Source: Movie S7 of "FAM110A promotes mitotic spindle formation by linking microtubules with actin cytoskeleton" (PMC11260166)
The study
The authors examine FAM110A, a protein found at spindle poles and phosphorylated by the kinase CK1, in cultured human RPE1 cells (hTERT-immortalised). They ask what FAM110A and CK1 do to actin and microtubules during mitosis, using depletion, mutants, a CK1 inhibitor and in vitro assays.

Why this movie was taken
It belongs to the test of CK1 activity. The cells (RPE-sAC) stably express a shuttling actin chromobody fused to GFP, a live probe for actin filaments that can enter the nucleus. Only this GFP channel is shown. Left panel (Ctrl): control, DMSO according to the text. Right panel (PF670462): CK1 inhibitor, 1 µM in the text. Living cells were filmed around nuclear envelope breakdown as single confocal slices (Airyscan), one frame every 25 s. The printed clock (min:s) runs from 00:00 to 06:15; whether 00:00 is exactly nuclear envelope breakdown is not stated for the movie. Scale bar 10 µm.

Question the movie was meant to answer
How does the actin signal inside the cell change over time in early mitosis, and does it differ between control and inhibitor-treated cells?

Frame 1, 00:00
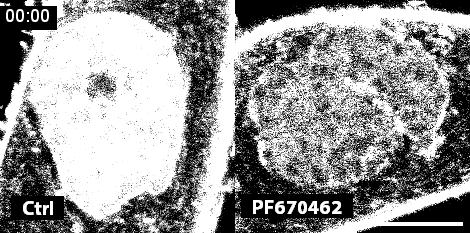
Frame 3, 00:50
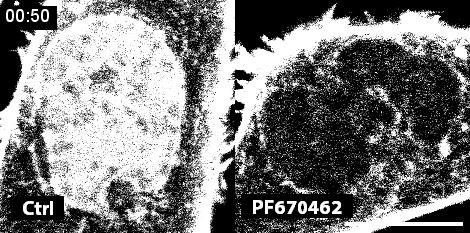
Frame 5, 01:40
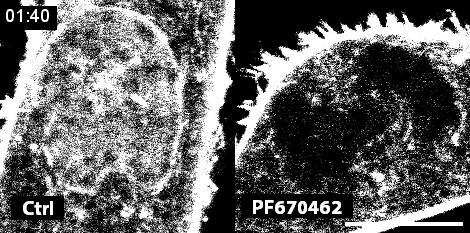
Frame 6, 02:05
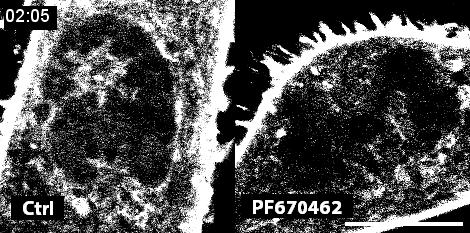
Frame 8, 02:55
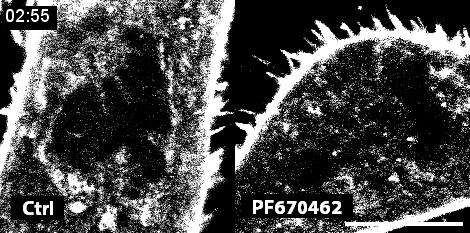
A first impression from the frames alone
Nucleus empties below cytoplasmic level while its outline is still recognisable, before cytoplasm breaks in locally. Seen: both cells follow the same order. Interior falls toward cytoplasmic level (treated 00:25, control 01:40), becomes darker than cytoplasm within the next 25 s (00:50, 02:05), and is then entered from two sides (treated 01:15, control 02:30-02:55). In the dark step the dim area largely keeps the old nuclear outline and reaches close to the remaining rim. Known: simple leakage can only equalise a freely diffusing probe. Inference: something creates or maintains a depletion. Options are chromosome exclusion, capture of probe by cytoplasmic actin, a remaining membrane barrier, or export outlasting import if the shuttling probe carries an export signal (not stated in the background). Dark area extending close to the rim makes exclusion by separate chromosomes alone less satisfying, though crowded prometaphase chromatin could do it. A distinct drained-but-not-yet-invaded stage would be worth defining.

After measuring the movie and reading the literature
Old nuclear area goes dark for an actin probe
As the nuclear envelope breaks down, an actin probe in the old nuclear area drops below the cytoplasm's level in all nine filmed cells examined and stays low, but stills of other cells show another protein filling that area meanwhile, so it is probably a place with little actin for the probe to hold, not a sealed, emptied compartment.

What could not be tested comes first. None of these movies contains an inert protein, a probe unable to bind actin, or a DNA or membrane marker, so the cause of the dark nucleus is inferred. What happens can be counted.

Before division the actin probe is concentrated in the nucleus. When the envelope opens, it falls below cytoplasmic level in both cells of this movie: control median 148 against 117 at 01:40, then 45 against 127 at 02:05; treated 91 against 116 at 00:25, then 39 against 96 at 00:50. Seven of seven cells in five other movies do the same, six by block test and one by hand boxes only, across the siRNA and drug conditions shown. The deficit lasts to the end of each file, so it is not a brief step. It is uneven: a core box in the treated cell is brighter than one cytoplasm box from 02:05 on, and two single-box comparisons in S2 and S6 are equal or marginal.

The proposed sequence, drained first and entered later, is not supported. In the control the bright central clump is already inside at 01:40 and fades later; the lower notch is at cytoplasmic level before the interior darkens. One lobe of the treated cell does partly refill.

The paper's Fig. 4D gives the most useful comparison, in two of two cells. mCherry-FAM110A is partly inside at 125 s, and at 200 s fills the area except small islands, while the probe is dark over nearly all of it. In metaphase cells such mCherry holes coincide with DNA. This argues against a remaining barrier and against chromosomes alone, but the protein binds actin and microtubules and is not a neutral control.

My reading (about 0.6): free probe becomes dilute everywhere, while cytoplasm stays brighter because it holds bound probe. Decline straight through cytoplasmic level fits. Cytoplasm is nearly flat in three cells but falls in others, which weakens the argument. Chromosome exclusion of GFP-like proteins is known and must contribute. The first reader listed probe capture among the options, so the interpretation is partly supported; the claimed stage is not.

The paper shows the dark area in Figs. 4, 5A and Suppl. Figs. 3 and 4A without a comment or plot that I found. The same probe was used earlier at this stage, and the outlining actin network is known. What is left is a modest caution: darkness of this probe does not mean an empty nucleus.

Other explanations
1) Chromosome exclusion as main cause: about 0.2. For: meGFP and dextrans with negative charge are excluded from mitotic chromatin (PMC9433320); dark areas become patchy. Against: likely chromosome islands fill only part of the sAC-dark area in Fig. 4D (2 of 2 cells), though the two proteins may differ in charge. S7 texture before and after darkening correlates weakly (r 0.21-0.30), an inconclusive test.
2) Lasting membrane barrier: below 0.05. mCherry-FAM110A is inside and microtubules grow in. Not tested in the S7 cells themselves.
3) Export outlasting import: about 0.05, for the early fall only; cannot easily hold a deficit once a larger protein passes freely. Untested; no export signal found in the passages read.
4) Actin or probe kept out by a spindle-region phase: about 0.08, not excluded.
5) Display, focus or bleaching as the whole effect: about 0.05. Nine cells show the same sign, but contrast stretching exaggerates the depth.

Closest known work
Nearest opened: PMC6520610 (passages), same sAC-TagGFP2 probe in RPE-1 and NIH 3T3 at mitotic entry, some videos with SiR-DNA. Same: probe, cells, stage. Differs: studies spindle and perinuclear actin; no passage found on the nuclear deficit; its videos were not viewed, so the deficit may well be visible there.
PMC6634967 (opened, passages): NEBD timed by GFP-LacI-NLS spreading out or GFP-tubulin coming in; actin network on the outside of envelope remnants. Same: release, entry and a lasting actin outline. Differs: no probe deficit measured.
PMC9433320 (opened, passages): negatively charged GFP, dextrans and tubulin excluded from mitotic chromatin. Same: a local deficit. Differs: at chromosomes.
PMC9066052 and PMC5778756 (not opened, abstracts): membrane-free spindle zone; tubulin redistribution when the boundary dissolves.
Left as new: only the measured deficit of this probe against cytoplasm, a descriptive detail.

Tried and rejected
Separate drained-but-not-entered stage: came out against in the control cell and in Fig. 4D. Chromatin texture correlation: inconclusive. Flat cytoplasm as a general rule: rejected, holds in only some cells. Block test on S1 siNC: not usable. Planned clipped-noise fit: not done. CK1 inhibitor difference: one cell each, no claim.

